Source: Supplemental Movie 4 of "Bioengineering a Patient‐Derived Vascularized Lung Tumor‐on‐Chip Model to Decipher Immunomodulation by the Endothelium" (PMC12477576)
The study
The authors build a microfluidic chip in which a tubular microvessel, lined by human lung microvascular endothelial cells, runs through a collagen I gel. Other tumor cell types can be embedded in the gel, and the authors test how they affect the endothelium.

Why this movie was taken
It belongs to a feasibility test of a chip made entirely from one lung cancer patient's cells (patient #14). Cancer cells, cancer-associated fibroblasts and CD8+ T cells, all isolated from the tumor, are embedded in the collagen; the endothelial cells come from healthy tissue of the same lung. This is a zoom on a region of the collagen with the embedded cells. Single panel, transmitted light (phase contrast), greyscale, no fluorescent marker; cell types are not labelled in the two frames seen. The clock runs from 0 to 495 min, 100 frames, so about 5 min apart. Scale bar 20 µm. Some movies in the study are projections of seven planes 3 µm apart; whether this one is, is not stated.

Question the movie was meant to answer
What do the different embedded cells look like, and how does each behave over time in the gel?

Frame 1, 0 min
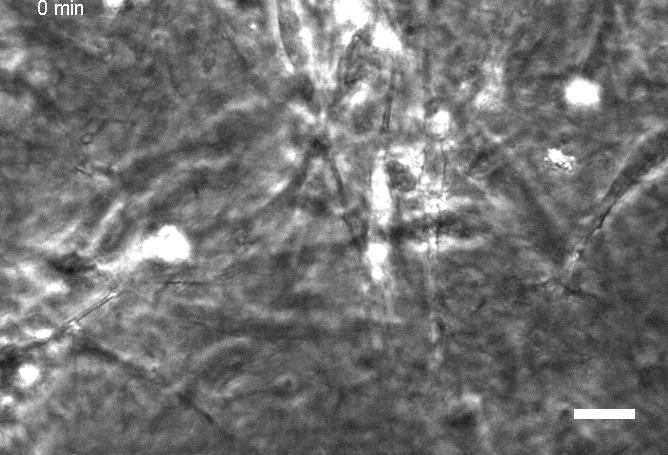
This gel rebuilds part of one patient's lung tumor: cancer cells, cancer-associated fibroblasts (CAFs) and CD8+ T cells share a collagen I matrix. In other 3D collagen cultures, fibroblasts grip fibers through integrins and pull with actomyosin, extending long processes and remodeling the matrix. Carcinoma cells often stay rounded or clustered and move slowly, whereas T cells squeeze through pores by amoeboid crawling at several micrometers per minute. Without labels, the movie must separate these types by shape and behavior; at 5-min intervals, a motile T cell could move more than its own length between frames.

Some cells have already spread and anchored in the gel, so the culture is past initial embedding. Long, thin processes, some tens of micrometers long, run along the right edge, toward the lower left and out from the crowded center, and are probably CAF extensions. Compact, refractile bodies about 7–12 µm across lie among them; these could be T cells, rounded cancer cells or dying cells. A small, granular body at the right looks more like a dying cell or its remains. In the center, bodies and processes overlap in depth, so their contacts are uncertain. Motility, killing and matrix pulling cannot be judged from one frame.

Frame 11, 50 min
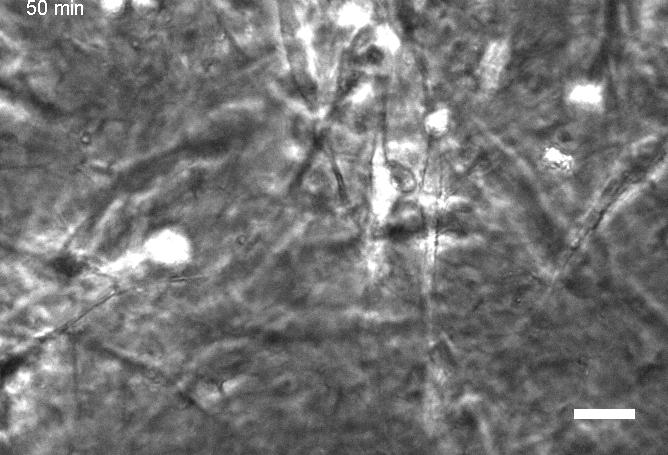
Over these 50 minutes the anchored cells slowly adjust their processes, and no cell is seen to crawl. The compact body about 7 µm across at the lower left dims where it sits from about 20 min, drifting only about 3 µm while a diffuse bright patch spreads around it, so it has probably moved out of focus or flattened. A crawling T cell should have left the spot: CD8 T cells in lung tumor stroma have a median speed near 3 µm/min, although in ovarian tumor stroma most barely move (PMC4600956). Its small size suits a lymphocyte, but its behavior here does not identify one.

Most other refractile bodies barely move, including the large one at the left and the granular remnant, which fits rounded cancer cells, arrested T cells or dying cells. The probable CAF at the right keeps its anchored axis but pushes its thin tip farther into the matrix, and its granular body appears broader behind it. A process below the central crowd also seems to lengthen, probably by actin-driven protrusion along fibers. The oval body beside the bright central spindle stays close to it, but its sharper outline may be focus, so signaling or killing cannot be inferred.

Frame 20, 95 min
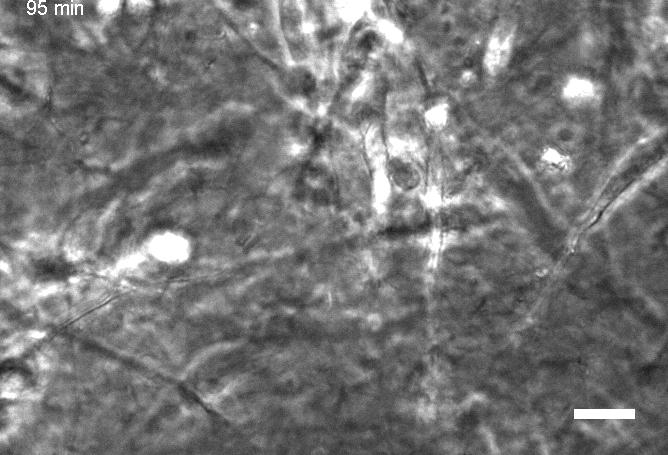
The anchored, CAF-like cells are now rearranging their reach through the collagen, extending some processes while others are lost. The right-hand cell keeps its axis, but its leading process reaches roughly 20 µm farther into the gel and the body behind it looks thicker. This fits actin protrusion at the tip, with cell contents probably following. At the lower left, an oblique process sharpens and lengthens, while the thick one beside it fades. A long, thin strand also becomes clear between the left-hand cell and the central crowd by about 80 min; it could be a process growing along fibers, or one coming into focus.

The central spindle extends a broader upper end while its lower tail fades, suggesting slow polarized movement. The oval body remains beside it, so the pairing has lasted 95 min, but contact is unproven. Most refractile bodies stay put, arguing against active T-cell crawling. A body about 4–5 µm across appears by 80 min beside the elongated bright cell and then stays, so it could be a small cell, a bleb or a fragment.

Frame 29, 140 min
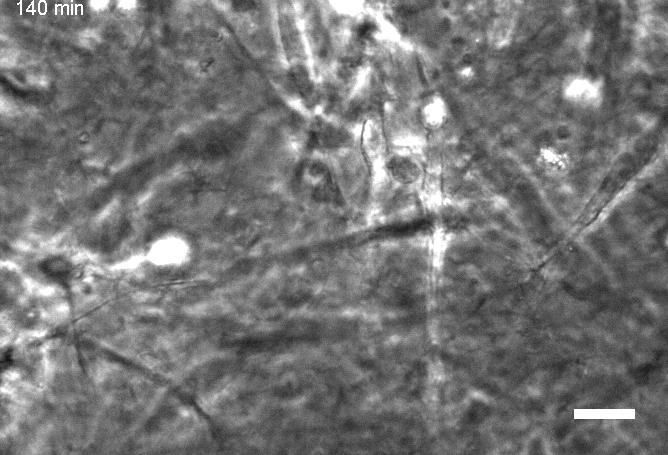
The anchored cells keep remodeling their reach through the collagen, and the cost of exploration shows: gains in one place are matched by losses in another. The right-hand probable CAF loses the faint outer part of its leading process between about 100 and 120 min, leaving a finer tip near its old branch point. The advance noted at 95 min was therefore probably provisional, as when a protrusion fails to form lasting adhesions, though focus drift could add to this. Below the central crowd, the transverse process darkens toward the left-hand cell while its opposite end fades, suggesting cell contents moving along an existing track. The vertical process crossing it thickens downward.

The left refractile body barely moves, but its tail narrows to a stalk that still bridges to the neighboring dark body. A thin strand about 25 µm long becomes clear below that dark body from about 110 min and darkens by 140, perhaps by refocusing rather than growth. The elongated bright cell at the upper right fades from about 110 min, so it has flattened or changed depth. The oval body still sits beside the dimming central spindle, with no visible sign of killing.

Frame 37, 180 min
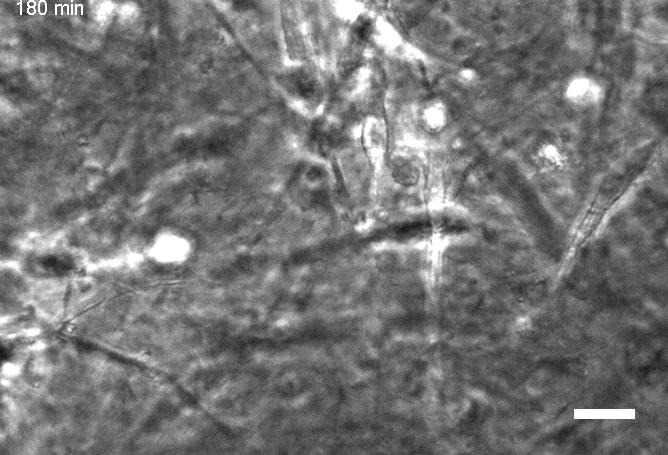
The right-hand probable CAF has moved from probing to carrying its body forward. Its fine tip shortens until about 155 min, then a blunter, thicker front pushes out by 180 min, while its rear tapers and draws in from the edge of the view. This fits fibroblast migration in 3D gels, where a fresh protrusion grips fibers and actomyosin pulls the rear along. A blurred process to its left darkens and lengthens toward this front, but contact is unproven because they may lie at different depths.

Below the central crowd, the transverse process thickens at its right end while its left tail fades, so the leftward flow suggested at 140 min was not sustained. The lower part of the vertical process fades too, through retraction or focus drift. The left refractile body stays put; the stalk that has bridged it to the neighboring dark body since the start persists, so the two may belong to one cell. At the lower left, a bright body as small as the one that dimmed early sharpens from about 170 min, roughly 5 µm from that spot, and is probably the same one. The oval body and granular remnant hold position, showing no T-cell-like crawling.

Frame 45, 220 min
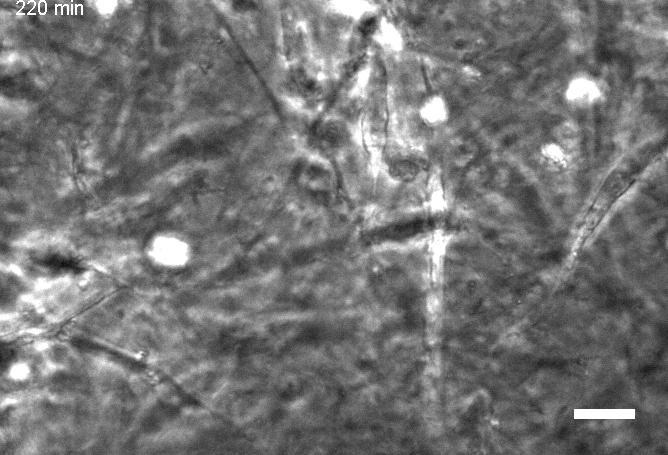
The probable CAFs keep trading one protrusion for another, and a link suggested earlier breaks. From about 200 min the stalk between the left refractile body and the neighboring dark cell fades, leaving the body rounded and in place. They are therefore more likely separate cells than the single cell suggested at 180 min, though retraction within one cell remains possible. The dark cell sharpens a fine process away from that body, and it converges with the oblique process, whose former far end fades. The two could be edges of one wedge-shaped front.

The right-hand probable CAF's rear broadens back to the edge of the view by about 200–210 min while its front thins, so the rear retraction read as forward migration at 180 min was not sustained. Upper left, a spiky, branched tip appears by 200 min and lengthens, probably filopodial probing of the matrix. The small body at the lower left stays sharp, about 3 µm from where it dimmed early on. A compact cell that hardly moved and went in and out of focus explains this better than a T cell crawling away and back. The oval body still shows no crawling.

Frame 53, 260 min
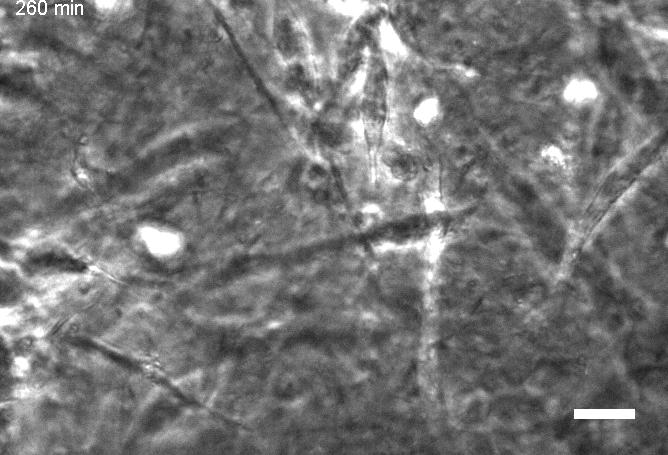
The left refractile body, static until now, becomes active. A small point rises from it at about 235 min and is withdrawn by 245; the body then elongates, and by 260 min it has a lobe on its upper-left side and has shifted about 4 µm that way. This fits a live cell with a contractile cortex probing the gel, making the dead-cell reading less likely. The drift is far slower than sustained T-cell crawling, so a cancer cell or a confined T cell both remain possible.

The nearby oblique process fades to a stub while the dark cell's fine process persists, which weakens the idea that they edge one wedge-shaped front. The descending strand extends roughly 10 µm farther into the matrix. Below the crowd, the transverse process regains its long left arm by about 235 min and later pushes its other tip past the vertical one, consistent with shuttling along an existing track. The right-hand probable CAF loses its fine tip as the neighboring process darkens toward it, but contact remains unproven.

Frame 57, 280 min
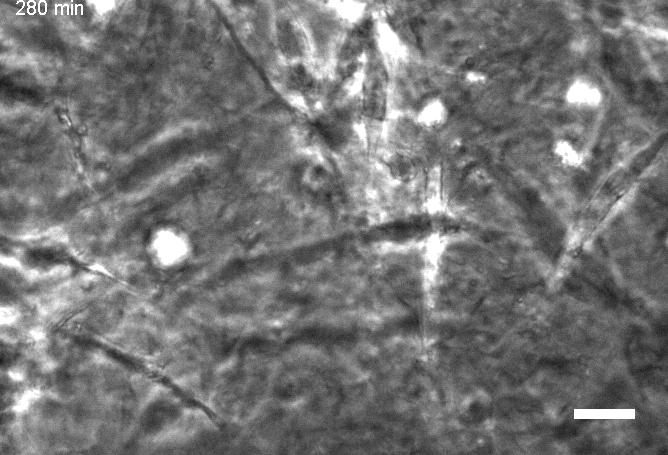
The left refractile cell pulls its lobe back in and rounds up. The lobe flattens by 265 min and is gone by 270, and the body settles about 3 µm back toward its earlier place. This was a reversible probe, as a contractile cortex can produce, not the start of migration, and it leaves cell type open.

The granular body, so far a stationary remnant, is displaced. A thin process about 20 µm long, running down past the right refractile body, reaches its edge by 275–280 min, and the body shifts about 4 µm toward that tip while it becomes brighter and more compact. This timing suggests debris or a dying cell being tugged by a neighbor's process, or by matrix it pulls, rather than a cell moving itself; their contact in depth is unproven.

Several processes withdraw together: the vertical one loses its lower 10–15 µm by 270 min, leaving a thin thread by 280, and the descending strand gives up most of its recent gain. Meanwhile the upper-left tip lengthens into a beaded thread, roughly 10 µm farther out, mainly after 270 min. Focus drift could contribute to the fading.

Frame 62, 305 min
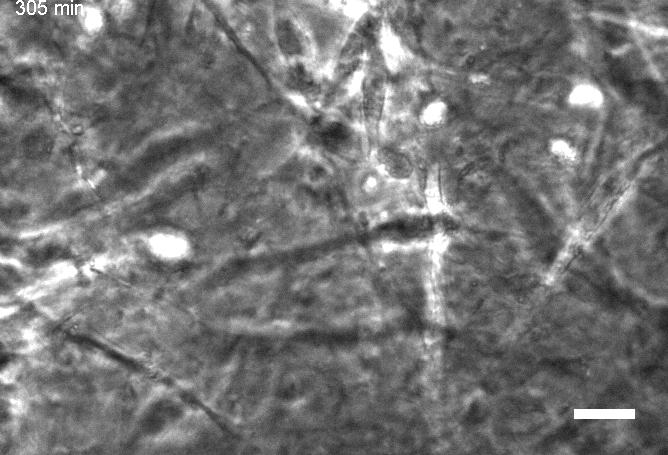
The left refractile cell starts probing again, this time in pulses. It is round until 285 min, stretches toward the upper right at 290, flattens with a leftward point at 295, rounds up at 300, and points left again by 305. Such short-lived shape changes with almost no displacement suggest a contractile cortex that cannot gain lasting grip or find a passable pore; they still do not identify the cell.

At the upper left, one of two adjacent refractile bodies slides about 7 µm deeper into the view between 280 and 305 min, roughly twice as far as its neighbor, so part of its movement is probably its own. Close by, the beaded thread lengthens to over 40 µm and meets a dark cell at the edge of the view by 295 min, either by growth or by coming into focus. The granular body stays displaced until about 295 min and then starts to slide back.

A broad, streaked process brightens from the left edge toward the dark cell there, mainly after 295 min; a CAF-like cell may be advancing. The vertical process regains a broad lower shaft by 285 min, so the withdrawal noted at 280 was short-lived and perhaps partly focus drift. In the crowd, a small bright spot becomes a ringed body, either a rounding bleb or a cell coming into focus.

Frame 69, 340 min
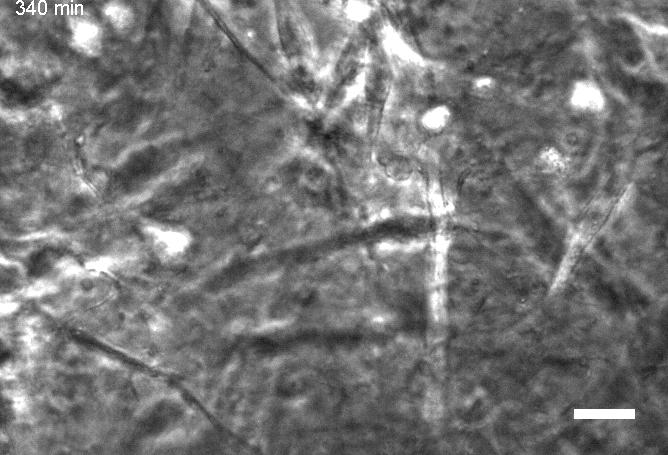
The left refractile cell turns its brief pulses into a steadier protrusion. It is rounded at 310–315 min, but from 320 it pushes a lobe up and to the left, and by 340 this has narrowed to a point. The direction matches the probe at 260 min, so a pore, fiber or persistent cortical polarity may favor that side. Because the body hardly moves, the lobe probably lacks enough grip to pull it, and cell type remains open.

The right-hand probable CAF loses its rear extension to the edge of the view around 320 min, leaving a shorter spindle, while its front gains only about 4 µm. This fits rear retraction, but a similar loss near 180 min reversed. The faint streak ahead of it vanishes, so no lasting new protrusion formed.

The upper-left refractile body moves about 5 µm more while its neighbor shifts less than 2 µm, which fits slow independent movement, near 0.2 µm/min, far below T-cell crawling. The granular body is back in its old place with its speckled texture by 310 min, as the process that had reached it fades; this fits debris pulled and released. The descending strand extends roughly 10 µm. The crowd's ringed body also disappears, fitting a transient bleb or defocus.

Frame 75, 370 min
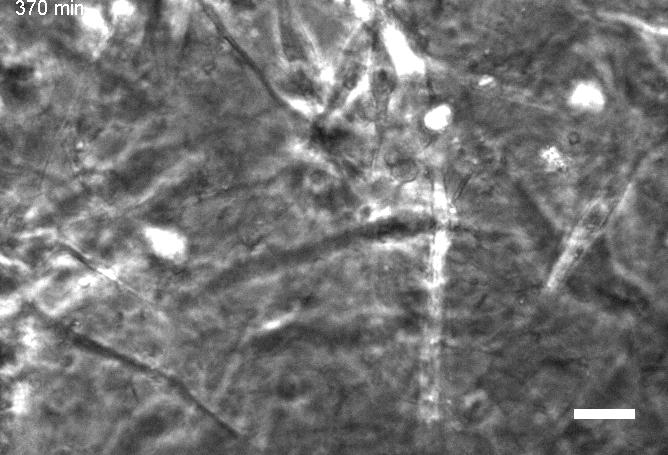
The anchored cells send out new thin processes, so exploration continues after six hours. From about 355 min the bright spindle at the top of the crowd, not the one beside the oval body, thickens, and a thread roughly 40 µm long appears from its lower end toward the right refractile body; it could be a new protrusion or one refocused, and contact is unproven. At the lower left, the dark cell's fine process straightens and lengthens by 360 min, probably guided by aligned collagen.

The right-hand probable CAF broadens its body and regains its thin rear extension while its front holds, so the rear retraction suggested at 340 min was not sustained. The left refractile cell keeps its upper-left polarity, forming a teardrop at 355–365 min and shortening by 370 min with little displacement, still without effective traction.

The upper-left refractile body turns back by about 5 µm, twice its neighbor's shift, and trails a short tail by 370 min. Shape change together with unequal movement fits an active cell better than passive matrix pulling. The granular body keeps its place and speckled texture.

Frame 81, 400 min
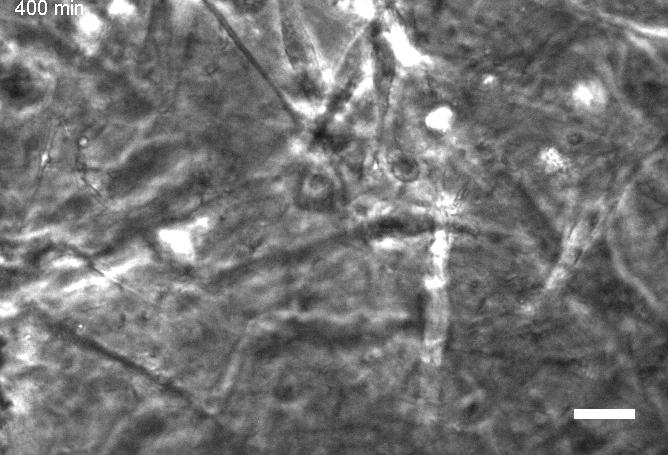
The left refractile cell abruptly redirects its protrusion. Its upper-left teardrop persists through 395 min, then disappears by 400 as a forked projection rises toward the upper right, where a small bright spot had appeared at 395. The body itself shifts only about 2–3 µm that way. Such a switch within 5–10 min suggests the cortex can form a new front quickly, and it weakens the idea of a fixed preferred side. It confirms an active cell but does not separate T cell from cancer cell.

The streaked process from the left edge lengthens by roughly 10–15 µm toward this cell, mostly before the switch. A push, tug or contact cue is possible, but touch is unproven.

The right-hand probable CAF sends a faint tip about 8–10 µm farther into the gel from 380 min, fitting renewed protrusion. Meanwhile the vertical process and descending strand lose their distal ends, and the 40 µm thread largely fades. The crowd's ringed bodies sharpen as the right refractile body blurs, so a focus change probably contributes.

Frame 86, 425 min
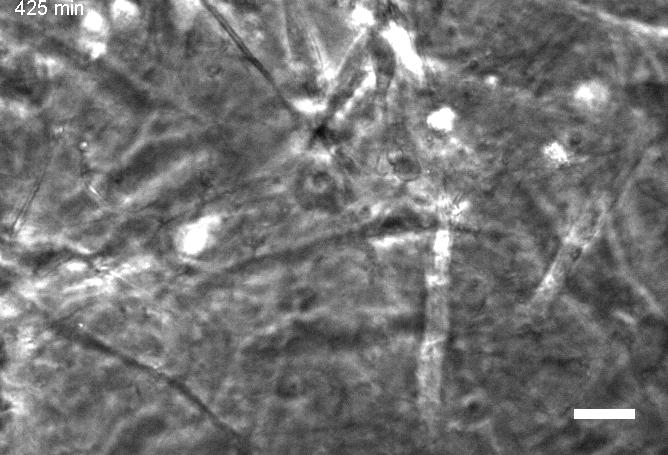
The left refractile cell now follows its protrusion: its body shifts about 4 µm toward the projection between 400 and 410 min. Its left-hand corner and lower point pull in and the forked front merges into one lobe. The cell then holds its new place while the lobe shortens, without springing back by 425 min. This fits gaining grip or wedging into a pore, followed by cortical contraction of the rear, and it revises the view that the cell lacks effective traction. One short step does not separate a T cell from a cancer cell.

Behind it, the streaked process from the left edge fades and fragments rather than following, which weakens the idea of a push. At the upper left, a beaded node disappears by 410 min and a straight thread about 35 µm long becomes clear by 420, possibly a process pulled taut or a tensed collagen fiber. The vertical process and descending strand regain roughly 15 µm each, mainly by 410 min, though refocusing may contribute.

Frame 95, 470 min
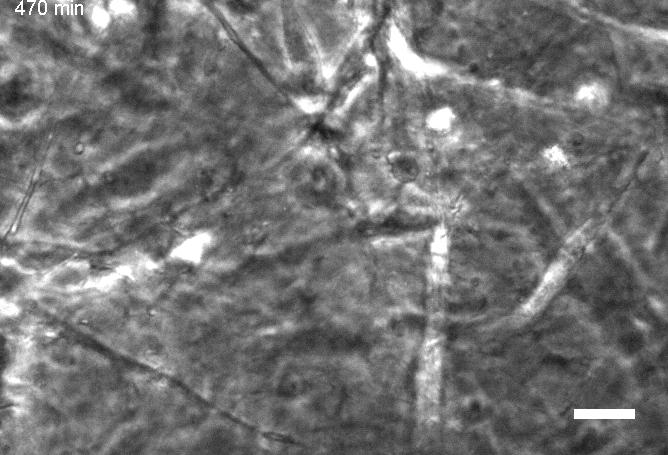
The left refractile cell goes through a stretch-and-retract cycle. From 430 min its upper-right lobe lengthens, carrying the body about 3 µm farther by 440, and by 450 the cell is a spindle with a fine leading point. Between 455 and 460 it shortens, and by 470 it is an angular, compact body about 5–6 µm back from its farthest point. It still sits about 5 µm from where it lay before 400 min, somewhat to one side of its earlier path. The newest front therefore lacked lasting adhesion and was pulled in, probably by cortical contraction, but much of the earlier step is kept. The streaked process brightens again almost up to this cell, so its fading at 425 min was not a lasting retreat, but touch remains unproven.

The bright spindle at the top of the crowd again sends out a thread about 40 µm long toward the right refractile body, strong from 450 min and brighter than at 370. Its return along the same path suggests a retained process or reused collagen track.

The right-hand probable CAF fattens toward its front after 460 min as its rear narrows, fitting forward flow of contents. The descending strand extends roughly 15 µm, and its end bends sideways by 450 min.

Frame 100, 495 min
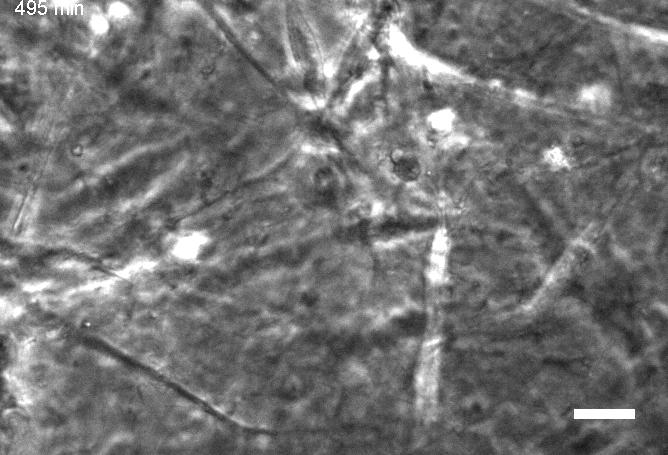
A cell in the central crowd sends a thin, branched process toward the left refractile cell. The process becomes clear at 480 min, about 35 µm long with a forked tip, and by 490 its tip lies roughly 10 µm farther on, just above that cell. The tip advance fits actin-driven probing, probably by a CAF, although refocusing could explain the sudden appearance.

The refractile cell stays stretched to the upper right until 485 min, shortens at 490 as the tip arrives and is rounder by 495, with almost no net displacement. Contact might trigger this, but the cell made similar cycles before, so coincidence is equally plausible.

The dark cell extends a darker process over the streaked one from 480 min, and the descending strand keeps its sideways tip, a lasting change of direction. The long process from the bright spindle at the top of the crowd stays strong to the end, so it is the most persistent of the late protrusions. The right-hand CAF dims and its front narrows, so the forward flow suggested at 470 was not sustained, though focus may contribute.

The movie ends with active but mostly anchored cells; no cell has shown T-cell-like crawling, and killing is never evident.

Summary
In this patient-derived collagen gel, spread cells (probably CAFs) explore by extending and withdrawing thin processes, while compact cells mostly stay in place. A body about 7 µm across at the lower left dims in place at 20–45 min and probably returns about 3–5 µm away from 170 min, so it most likely left focus rather than crawled off. The right-hand CAF repeatedly gains and loses its front and rear (120, 180, 220, 340 min). From 0 to 495 min, however, its front lies roughly 20 µm farther into the gel and its rear has drawn in, fitting slow net migration of a few micrometers per hour, although focus blurs its edges. The vertical process lengthens and thickens despite retractions, and the descending strand bends sideways by 450 min. The left refractile cell stays still until 235 min, then probes, steps about 4 µm at 400–410 min and keeps a net shift of about 6 µm. An upper-left refractile body drifts about 14 µm from 270 to 340 min, then turns back. The granular body is pulled about 4 µm as a process reaches it at 275–280 min and is back by 310. Actomyosin and adhesion turnover probably drive these cycles. Focus changes accompany many gains and losses.

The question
The movie answers partly. It separates behaviors but cannot assign identities, because nothing is labeled. Elongated, spread cells with processes tens of micrometers long are probably CAFs; 180 and 495 min show this best. Round refractile bodies could be cancer cells, arrested T cells or dying cells. The left one is clearly active at 260, 400 and 450 min, and the upper-left one changes shape and moves more than its neighbor, but near 0.2 µm/min. The granular body keeps its texture and moves only when a process touches its edge, favoring debris. No body moves at the 3 µm/min median of CD8 T cells in lung tumor stroma; many T cells there migrate slowly, so stationary T cells cannot be excluded (PMC4600956). T-cell contact and killing cannot be demonstrated.

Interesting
First, the left refractile cell repeatedly forms and retracts fronts, switching direction within 5–10 min at 400. Its cortex may repolarize quickly while adhesion or pore size limits movement. Confidence is high for activity, low for mechanism. Label F-actin and collagen, then vary pore size or inhibit myosin or integrins.

Second, processes return along earlier paths: the transverse one by 235 min and the 40 µm thread by 450, which then stays to the end. Cells may reuse aligned or remodeled collagen tracks. Confidence is moderate for the path, low for reuse, since refocusing could mimic it. Image membrane-labeled CAFs with fiber reflectance in z-stacks, with and without MMP inhibition.

Third, thin processes reach compact bodies. One meets the granular body at 275–280 min, which shifts toward it and returns as the process fades; another, probably from a CAF, lies just above the left refractile cell by 490 min as that cell starts to round. Confidence in a passive tug is moderate; a contact response in the live cell is doubtful, since it made earlier cycles alone. Label both partners, confirm contact in 3D, and compare movement with and without contact across many pairs.

